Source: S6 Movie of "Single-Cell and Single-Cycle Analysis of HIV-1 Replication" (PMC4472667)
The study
The authors infect cultured human cells with single-cycle HIV-1 carrying fluorescent reporter genes, and use time-lapse microscopy, flow cytometry and western blots to time the steps of the viral replication cycle, in single cells where possible.

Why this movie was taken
It is the second example of an individual MT-4 cell (human T-cell line) that stably expresses mCherry fused to APOBEC3G (A3G), a host antiviral protein, and is infected with HIV-1(Nef:GFP). Red is mCherry-A3G. Green is GFP inserted in place of the viral nef gene, so it reports early viral gene expression. The cell was immobilised on an adhesive-coated glass-bottom dish. Panels: GFP upper left, RFP (mCherry) upper right, green and red overlay lower right, overlay on DIC (transmitted light) lower left. The printed clock runs from about 12:12 to 28:43, apparently hours:minutes after infection; images were taken every 2–5 min. No scale bar is visible in the first and last frames.

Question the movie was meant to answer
How do the viral reporter and mCherry-A3G signals behave over time in a single infected cell, and how do they relate in time?

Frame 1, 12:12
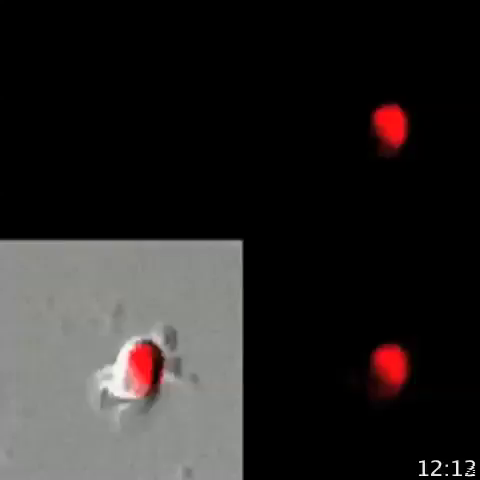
This MT-4 T cell still holds a large stock of mCherry-A3G and shows no detectable viral gene expression, about 12 hours into the infection. The A3G signal is strong in the cell body, with a dimmer zone at one end, while the GFP channel is dark. The cell is alive-looking and attached, with a rounded body and thin protrusions at its base.

A3G is a mainly cytoplasmic cytidine deaminase. If packaged into budding virions, it mutates viral DNA made in the next target cell. HIV-1 counters it with Vif, which is known to bring A3G to a CBF-β/cullin-5 ubiquitin ligase, sending it to the proteasome. After reverse transcription and integration, the provirus first yields fully spliced mRNAs encoding Tat, Rev and Nef; GFP, in nef's place, reports this phase. Vif comes from a partially spliced mRNA whose export needs Rev, so it should follow. The experiment therefore asks whether A3G falls after GFP appears, and how long afterwards.

The dark GFP channel cannot say which step the virus has reached: the provirus may be unintegrated, silent, or already transcribed with too little matured GFP to detect. The intact A3G pool suggests that little Vif has acted yet.

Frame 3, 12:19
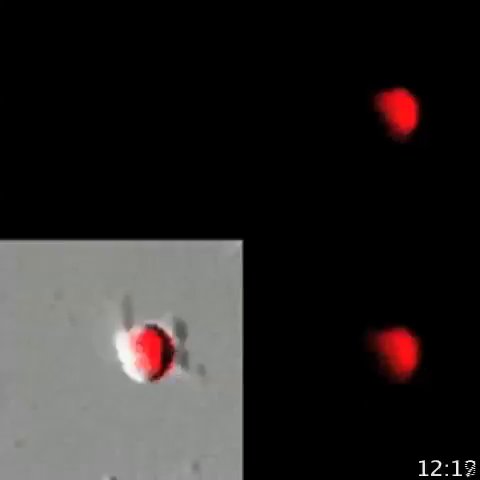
The T cell has pulled in the broad protrusions at its base and rounded up within about seven minutes, while its A3G stock and silent GFP channel look unchanged. The dim A3G-containing tail has largely drawn back into the body. This speed fits actomyosin contraction and turnover of cortical actin in a cell still tethered to the adhesive, probably ordinary T-cell motility rather than a viral effect. Rounding before mitosis is possible, but nothing here shows chromosomes or division. Part of the cell's displacement is field drift, since nearby particles shift too.

A3G now lies to one side, with a weaker zone on the other. Because A3G is mostly cytoplasmic, that zone may mark the nucleus, though there is no nuclear marker to confirm it. The altered A3G outline therefore reads as redistribution with cell shape, not degradation: overall brightness remains high, giving no sign of Vif-driven loss.

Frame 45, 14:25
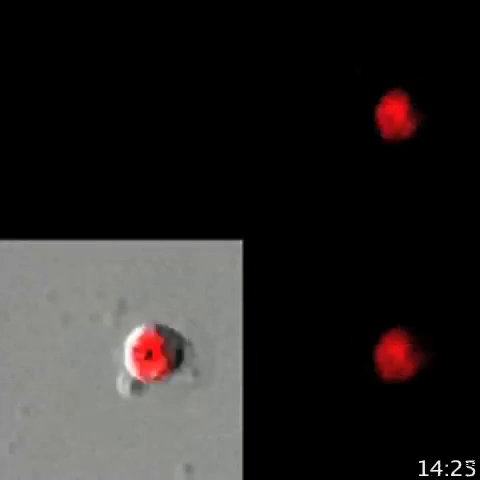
The T cell spends these two hours remodelling its surface, still without detectable viral gene expression and with its A3G pool largely intact. It pushes out protrusions in turn on different sides, including a broad lobe near 13:20 and thin tails near 13:43 and 14:02, then rounds up again. Probably, actin-driven extension alternates with actomyosin retraction while the adhesive keeps the cell body from travelling. Continued protrusion without division weakens the idea that the rounding at 12:19 was preparation for mitosis.

A3G extends into the bases of the two thin tails, as expected for a cytoplasmic protein. Its weak zone does not keep one position, and around 12:40 A3G looks almost uniform, so my nuclear reading of that zone is less secure.

A3G brightness dips near 13:09 and partly recovers by 13:43, which fits changing cell thickness or focus better than steady Vif-driven destruction. The dark spot in the DIC overlay has no counterpart in the mCherry channel, so it is not an A3G-free vacuole.

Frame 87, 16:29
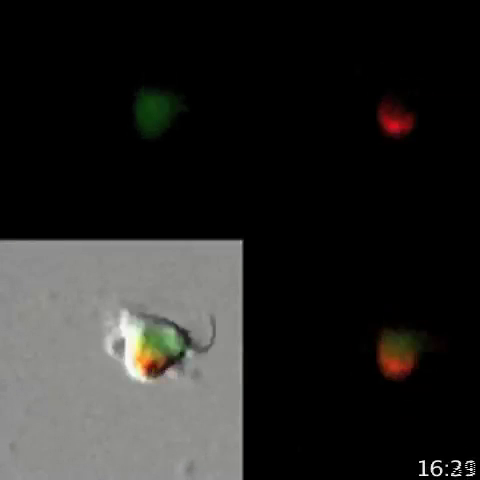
The provirus is now being expressed: GFP is just detectable from about 15:35, clear at 16:06 and somewhat brighter at 16:29. Transcription and translation must have started earlier, because GFP has to fold, mature and accumulate before it shows. Tat feedback probably drives the rise, though these frames cannot show it.

A3G is still strong and nearly uniform at 15:07, then becomes concentrated toward one end. Its summed signal drops by about a third soon after GFP appears, partly recovers around 16:06 as the cell rounds, and by 16:29 is about half its 15:07–15:35 level, held in a small crescent that is still bright. GFP fills the A3G-poor region, so that region is still within the cell. It could be the nucleus, which free GFP can enter and A3G largely cannot, but without a nuclear marker this remains a guess. The decline could be the start of Vif-driven degradation, yet redistribution or focus could contribute, and an earlier dip recovered.

The cell keeps extending and retracting protrusions, including a long curved tail at 16:29, so early viral expression has not visibly stopped its motility.

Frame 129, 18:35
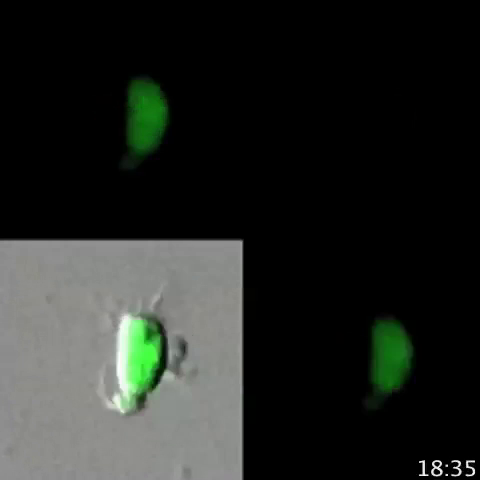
The T cell has lost its detectable A3G while viral gene expression stays high, most likely because Vif is now sending A3G to the proteasome. A3G is still a fairly bright crescent at 16:50, falls quickly after 17:12 through 17:32 and 17:53, leaves only a trace at 18:06, and is undetectable from about 18:11. The visible loss therefore ends roughly two and a half hours after GFP first appeared, as expected if Vif needs Rev-dependent mRNA export. Below-detection A3G may remain.

Unlike the earlier dip, this one does not recover. GFP stays bright in the same cell, arguing against defocus or leakage through a ruptured membrane, and A3G had survived hours of imaging, so sudden bleaching is unlikely. Vif itself is not labelled.

At 17:12 A3G forms a ring around a weak centre that GFP fills, strengthening the nuclear reading.

GFP keeps climbing while A3G falls, gaining a further third or so between 17:12 and 17:50, and only then pauses. Its dimming at 18:11 and 18:35 accompanies elongation, so reduced expression cannot be inferred. The cell keeps extending protrusions, so it remains active.

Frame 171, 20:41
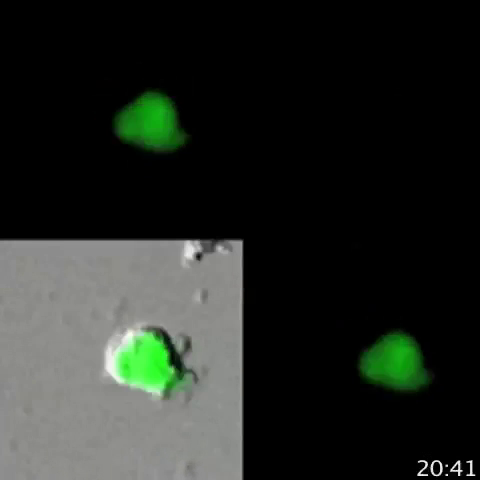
The infected T cell keeps its A3G pool below detection for another two hours, which suggests that A3G removal is sustained rather than a single burst. This cell line expresses mCherry-A3G stably, so new protein should return if Vif activity lapsed. Probably Vif keeps sending newly made A3G to the proteasome, some of it before its mCherry matures. Reduced A3G synthesis could also contribute, and this movie cannot separate the two.

GFP keeps accumulating: the signal summed over the cell rises by roughly a quarter over these two hours, most of it after 19:30, so the viral reporter is probably still being made after A3G is gone. Shape adds faster swings. GFP brightens when the body is compact, at 18:56, 19:17 and 20:20, and dims when the cell spreads, as at 19:38. That supports reading the dimming at 18:35 as a thickness effect. Because GFP is long-lived, slow accumulation cannot tell how fast the provirus is being transcribed.

The cell repeatedly extends rounded lobes and thin processes, then broadens by 20:41 with a GFP-containing corner. Some lobes could be blebs, but they come and go while GFP is retained, so the membrane appears intact and death is not evident.

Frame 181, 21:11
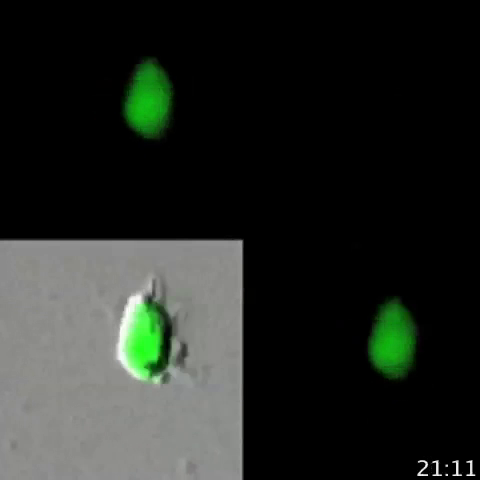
The infected T cell shifts its body a short way in the direction of a new protrusion, like one step of amoeboid migration. It first contracts from its spread shape to a compact one by 20:47, while a thin process at one end comes and goes. Around 21:02–21:05 a blunt lobe pushes out from that end and faint GFP enters it, showing that it is continuous with the cytoplasm but thin. By 21:11 the lobe has merged into an elongated body and the opposite end has drawn forward. Particles on the dish hold their places, so this is cell movement, not drift; my earlier view that the adhesive keeps the body from travelling was too strong.

Actin polymerisation or cortical pressure could have driven the lobe, with myosin contraction probably pulling up the rear. GFP retention and coordinated recovery of shape argue against death. GFP stays high and A3G remains undetectable, so late infection has not stopped motility, and A3G shows no rebound.

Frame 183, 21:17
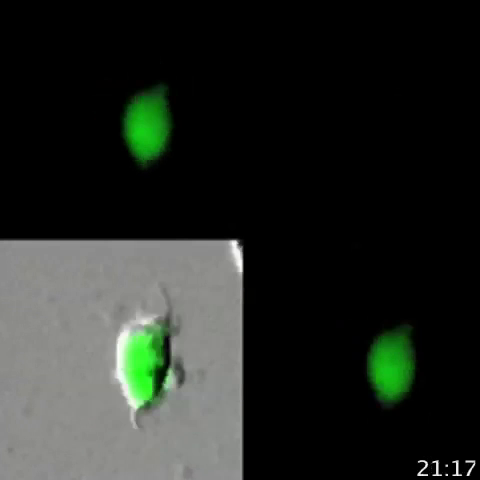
The infected T cell moves again, shifting about a third of its length within six minutes, away from the end that carried a thin process at 21:11. Particles on the dish shift slightly the same way, so drift explains a small part, but most of this is the cell's own movement. What was the process-bearing end now trails a thin filament with faint GFP at its base, which looks like a retraction fibre: a strand of membrane left stuck to the adhesive while actomyosin contraction, probably, pulls the body on. A second thin, curved process extends from the new leading end and may be an exploratory or anchoring extension. This suggests that the cell makes short steps and can change which end leads, rather than keeping one stable front.

The body keeps its compact oval shape and its GFP, so the membrane appears intact, and A3G remains undetectable. The virus's hold on A3G is therefore unchanged while the cell stays motile.

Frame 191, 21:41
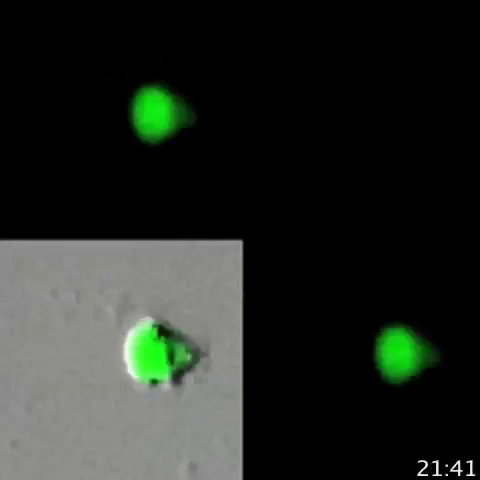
The infected T cell reshapes its cortex on a scale of minutes but makes little net progress, because about half of its small displacement is shared by particles on the dish. By 21:26 it has pulled in its long end processes and rounded up. It then spreads at 21:29 with short, thin projections on several sides, elongates with a process at each end by 21:38, and by 21:41 has a rounded body with a single tapered protrusion roughly perpendicular to its 21:17 axis. Neither 21:17 process became a lasting front, so that cell shows no stable polarity. Probably, local actin assembly and actomyosin contraction compete around the cortex, with adhesive contacts holding some processes.

The wedge contains faint GFP, so it is thin cytoplasm continuous with the body; whether it is a new front or a tethered rear is unclear. GFP again dims on spreading and brightens on rounding, which fits changing thickness better than new expression. A3G stays undetectable, so its suppression persists.

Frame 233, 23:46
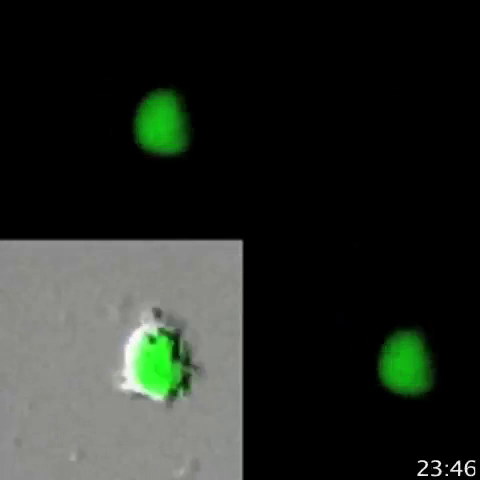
The infected T cell stays in place but remodels strongly for two more hours, while A3G remains undetectable, now more than five hours after its loss. The wedge seen at 21:41 is gone by 22:02, so it was neither a lasting front nor a rear. Short spikes, a GFP-containing lobe (22:22) and small rounded knobs (clearest at 22:43 and 23:25) then appear on different sides. The largest change comes at 22:58, when the body stretches to more than twice as long as wide; it is nearly round by 23:04, then tapers at both ends at 23:10 and rounds again. Most likely actin-driven extension, for a moment along one axis, is overcome within minutes by cortical actomyosin contraction. The knobs with little GFP could be ruffles, thin lobes or small blebs. If blebs, they might signal stress, but the body recovers its shape each time and keeps its GFP, so death is not evident.

GFP is dimmest when the cell is stretched at 22:58, bright when it is compact at 23:04, then dims as it broadens by 23:46. Summed over the cell, GFP is almost level across these two hours, so accumulation has slowed and there is no sign of steady loss. The lasting A3G suppression suggests Vif remains active; virus assembly and release cannot be seen here.

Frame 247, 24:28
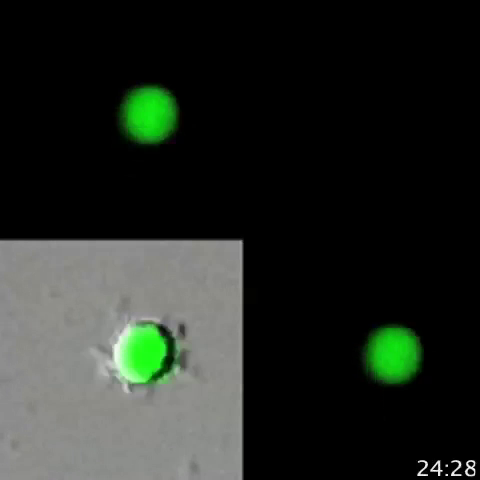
The infected T cell ends this interval by rounding into a near-sphere, after trying protrusions on opposite sides. It pushes a faintly GFP-containing lobe from one end by 23:52, withdraws it by 24:01, bulges at the opposite end by 24:07, and spreads lobes on two sides at 24:13 (the faintest wedge may blend neighbouring time points). Between 24:22 and 24:28 it changes from elongated to round, with short processes left around the rim, some probably retraction fibres. Cortical actomyosin contraction likely drives this quick rounding. A thin curved strand beside the body changes shape between 24:01 and 24:13, so it is probably a flexible, partly free membrane process.

This may be another transient rounding. Mitotic rounding or early stress are alternatives, but no division, blebbing or GFP loss is visible. GFP is brightest when the cell is compact, at 24:01 and 24:28, again fitting thickness. A3G stays undetectable, so its suppression outlasts these shape changes.

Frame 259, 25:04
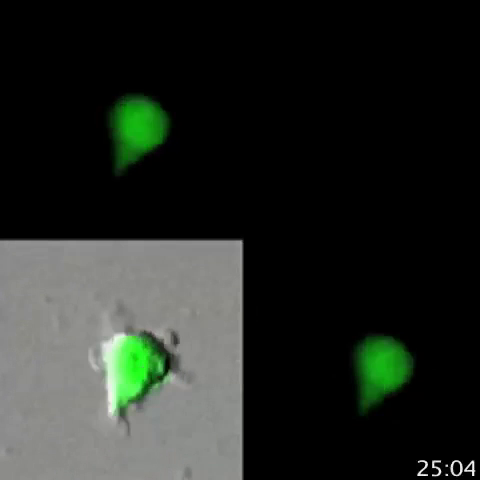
The infected T cell gives up its round shape within six minutes and returns to probing, so the rounding at 24:28 was transient; neither mitosis nor progressive collapse fits. This time its protrusions keep to one half of the cell. A blunt lobe forms by 24:34, pointed processes extend by 24:40, and a GFP-poor lobe spreads at 24:52 before being almost fully withdrawn at 24:58. By 25:04 a GFP-containing wedge with a thin terminal filament has grown from nearby.

Short processes on the opposite side persist throughout and may be adhesive-held fibres. The bias suggests that actin assembly or a weakened cortex temporarily favours one side, with actomyosin contraction repeatedly pulling the lobes back. It gives little net travel, since about half of the body's small shift is shared by particles on the dish.

GFP dims on spreading and recovers on rounding at 24:58, again matching thickness and arguing against leakage. A3G remains undetectable, so its suppression continues.

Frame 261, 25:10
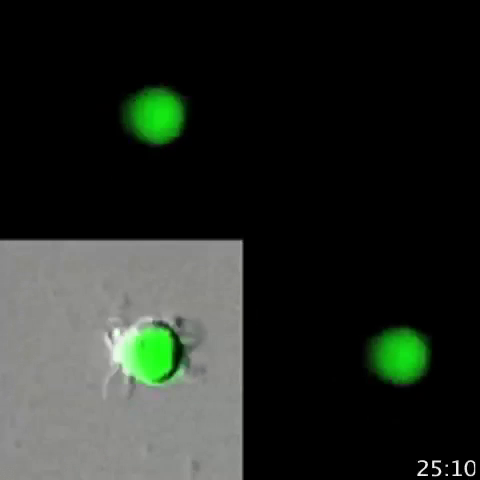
The infected T cell withdraws its wedge and rounds up within six minutes, so that protrusion was another short-lived attempt rather than a lasting front. The cytoplasm that filled the wedge has been drawn back into a compact body. Cortical actomyosin contraction, probably with loss of actin support and adhesion at the tip, would explain such quick retraction. About half of the body's displacement is shared by particles on the dish, so the cell itself makes little headway.

Thin curved strands remain on the side where the wedge lay and may be retraction fibres. Short processes and a thin, GFP-poor lobe ring other parts of the rim, so the one-sided bias of the past half hour has faded. GFP brightens as the cell rounds, again fitting greater thickness better than a burst of viral expression, and its retention argues against membrane rupture. A3G is still undetectable, with no sign of recovery.

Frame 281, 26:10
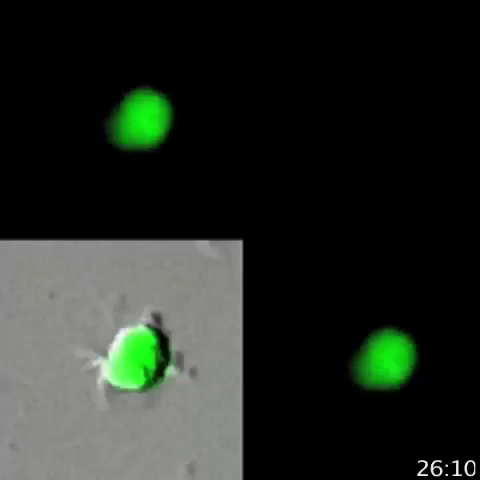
The infected T cell spends another hour probing from the same stretch of membrane without settling into migration, while its viral reporter climbs again. A GFP-containing wedge grows from one end by 25:19 and is withdrawn by 25:31, when the body is compact again. A sharp corner and a thin process follow at 25:40, the body tapers at 25:49, and a thin, faintly GFP-containing lobe appears at 26:01 (perhaps blended with neighbouring time points). By 26:10 the body is compact, with short processes beside it. Local actin assembly probably keeps restarting there, with cortical contraction ending each attempt. A knob at the opposite end remains visible from 25:40 to 26:10, so it may be adhesion-held. Nearly half of the body's small shift is shared by particles on the dish.

GFP dims with the wedge and recovers on rounding, so the membrane still appears intact. Beneath those swings the summed GFP rises by about 15% from one compact state (25:10) to the next (26:10), which fits continuing reporter synthesis after the flat period around 21–24 h. A3G stays undetectable about eight hours after its loss, consistent with continuing Vif activity, though reduced A3G synthesis remains possible.

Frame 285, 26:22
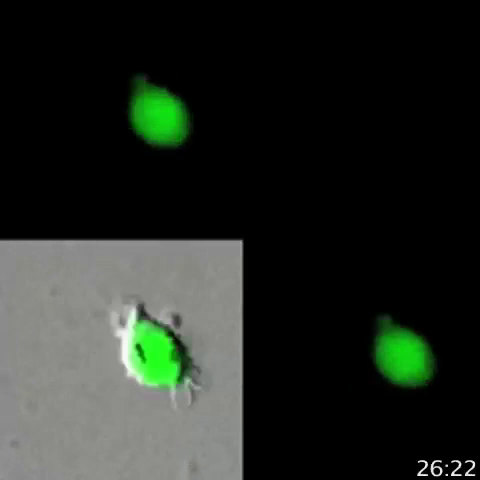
The infected T cell re-orients and then takes a real step, moving about a quarter of its length, mostly between 26:16 and 26:22. Particles on the dish shift only slightly, so most of this is the cell's own movement. It first pulls in the low taper and pushes a blunt, GFP-containing corner from an adjacent part of the same side by 26:16, with little change of body position. By 26:22 the body has moved away from that side, leaving a narrow, faintly GFP-filled process roughly behind it. The corner therefore did not become a front; the process is probably a tethered rear, with actomyosin contraction drawing the body forward. Thin looping strands at the other end may be exploratory membrane or loose fibres.

A rim knob appears to travel with the body. If it is the one noted earlier, it is not fixed to the dish as I suggested.

GFP remains in the body and A3G undetectable, so motility continues without a visible A3G rebound.

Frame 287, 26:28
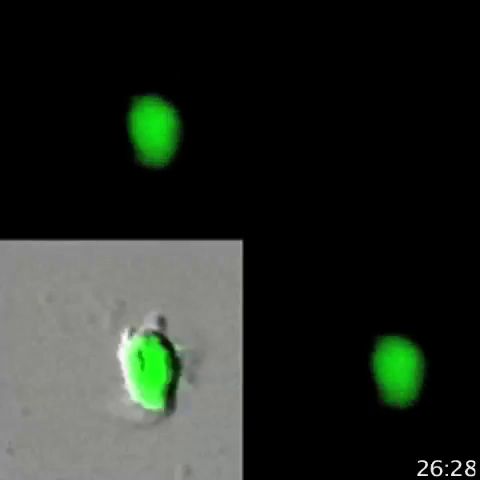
The infected T cell draws in its rear but does not carry on along its last step: it swings its long axis and edges off at roughly a right angle to that step, spreading a thin front ahead. The narrow GFP-containing process seen at 26:22 has been withdrawn, which supports reading it as a tethered rear. At the far end of the body a broad, fan-like sheet with almost no GFP has spread, and the body has elongated toward it. This looks like a lamellipodium: a sheet too thin to hold much cytoplasm, probably pushed out by branched actin while myosin contraction brings up the rear.

Particles on the dish account for roughly half of the body's shift, so the cell's own advance is only about a tenth of its length. The cell may be briefly polarised, but the change of heading means the two steps do not add up to persistent migration. The looping strands near the former front are largely gone, so they were not lasting anchors. The rim knob now lies near the trailing end.

GFP stays in the body and A3G undetectable, so A3G suppression continues.

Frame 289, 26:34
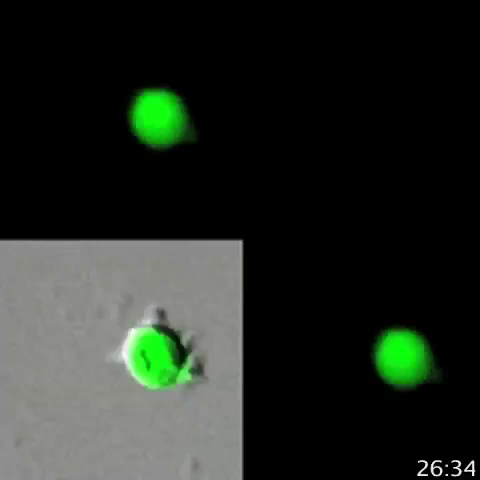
The infected T cell abandons its forward step within six minutes, withdrawing the thin front and rounding up. The fan-like sheet seen at 26:28 is gone and the front edge has drawn back, while the rear edge hardly moves once the drift shared by particles on the dish is allowed for. The body therefore shortens from the front rather than advancing, so the sheet was only a transient lamellipodium-like extension and the polarity I inferred did not last. Probably, actin assembly or adhesion at the front failed and cortical actomyosin contraction took over.

A faintly GFP-containing wedge now extends from the flank, beside GFP-poor lobes and close to where small projections already lay at 26:28. A short spike lies on the opposite flank. These could be new probes or strands held by the adhesive. The rim knob remains at the former rear.

GFP brightens with rounding, again fitting greater thickness, and its retention argues against rupture. A3G remains undetectable.

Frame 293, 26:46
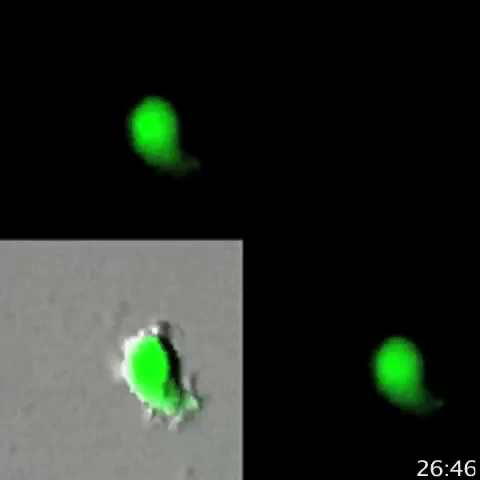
The infected T cell replaces its flank wedge with two quick probes in turn, but goes almost nowhere: nearly all of the body's small shift is shared by particles on the dish. The wedge is withdrawn by 26:40, so it was another short-lived probe, and a blunt GFP-containing corner with a thin curved strand appears on the other side of the end opposite the rim knob. By 26:46 that corner and strand are gone, and the same end has drawn out into a bent, GFP-containing taper fringed with short spikes.

This is roughly the end where the thin front failed earlier, so local actin assembly probably restarts there while cortical contraction keeps clearing each attempt. The taper could be a new front or an adhesive-held extension.

Small knobs now roughen more of the rim. They may be ruffles or early blebs, but the body keeps its GFP, arguing against rupture. A3G remains undetectable.

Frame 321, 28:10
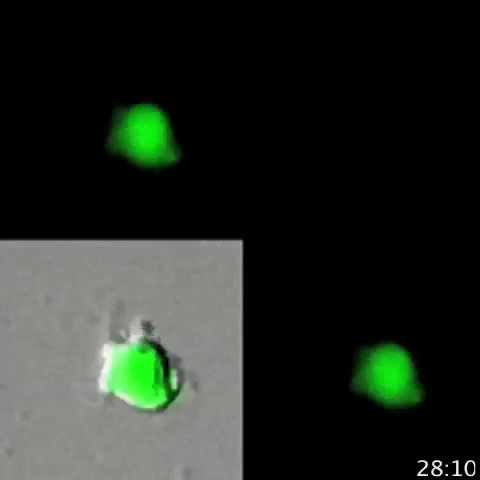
The infected T cell keeps probing from the end opposite the rim knob, then spreads onto a flank that had been quiet for the past half hour. The taper from 26:46 has shortened into two blunt corners by 27:01, so it did not become a front. The cell is compact by 27:28–27:43, pushes a ruffled, faintly GFP-containing lobe from that end at 27:55, and by 28:10 has replaced it with a broad flank wedge and a pointed corner on the other side. Actin assembly probably restarts at new sites as cortical contraction clears old ones. The body ends less than a tenth of its length from where it began, and dish drift shares part of that.

The rim is nearly smooth at 27:28, so the roughness at 26:46 was transient, favouring ruffles over progressive blebbing. A GFP-poor knob cluster persists at one end; its nature is unclear.

GFP reaches its highest level of the movie while the cell is compact around 27:40–27:50, bright enough to fill the display range, so the true peak may be higher. It then dims as the cell spreads, without sign of leakage. A3G remains undetectable about ten hours after its loss, so its suppression holds.

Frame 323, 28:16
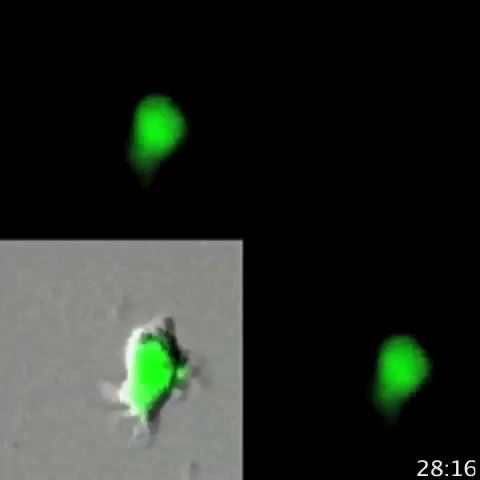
The infected T cell draws in its broad flank wedge and the opposite corner within six minutes and extends a single taper from the end opposite the knob cluster, the region that has produced most of the recent probes. The taper reaches past the former cell edge by roughly a third of a body length, so it is real extension, not just what is left as the sides contract. Its faint GFP shows thin cytoplasm continuous with the body. Probably, cortical contraction clears the flanks while actin assembly or cortical pressure pushes out that end.

Thin strands beside the withdrawn wedge may be retraction fibres; those beyond the taper tip could be exploratory or adhesive-held. Particles on the dish share nearly all of the body's shift, so the cell hardly travels. The knob cluster now lies closer to the rim, as a GFP-poor cap, more like flexible membrane than a fixed structure.

GFP retention argues against rupture, and A3G remains undetectable.

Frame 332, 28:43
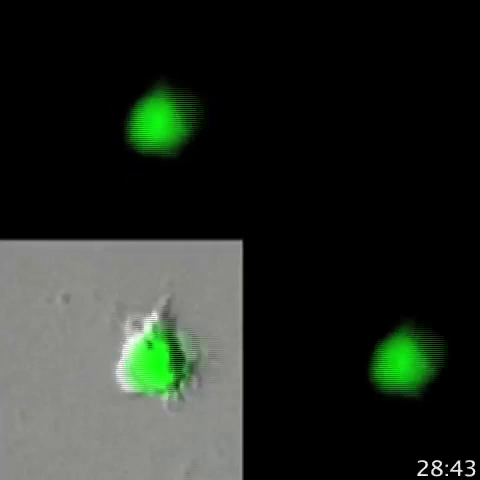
The infected T cell ends the movie by reversing its probing, withdrawing the end that had led and extending from the knob-bearing end. The taper shortens by 28:22 as a GFP-containing flank wedge and several spikes appear. The wedge is gone by 28:28, a sharp corner forms on the other side, and the cell is elongated again at 28:34. By 28:40 that end has pulled in, probably by cortical contraction, and a pointed process with GFP in its base has grown at the opposite end and persists at 28:43, so that end was not incapable of protrusion. The knob, now beside the process, stands out as a rounded, GFP-poor body from 28:22; it could be a bleb or an attached vesicle. The faint striped lobe at 28:43 blends neighbouring time points.

The body gains little ground and keeps its GFP. A3G remains undetectable about ten and a half hours after its loss. In this cell, then, viral expression preceded a lasting A3G loss, consistent with Vif, though Vif was never imaged.

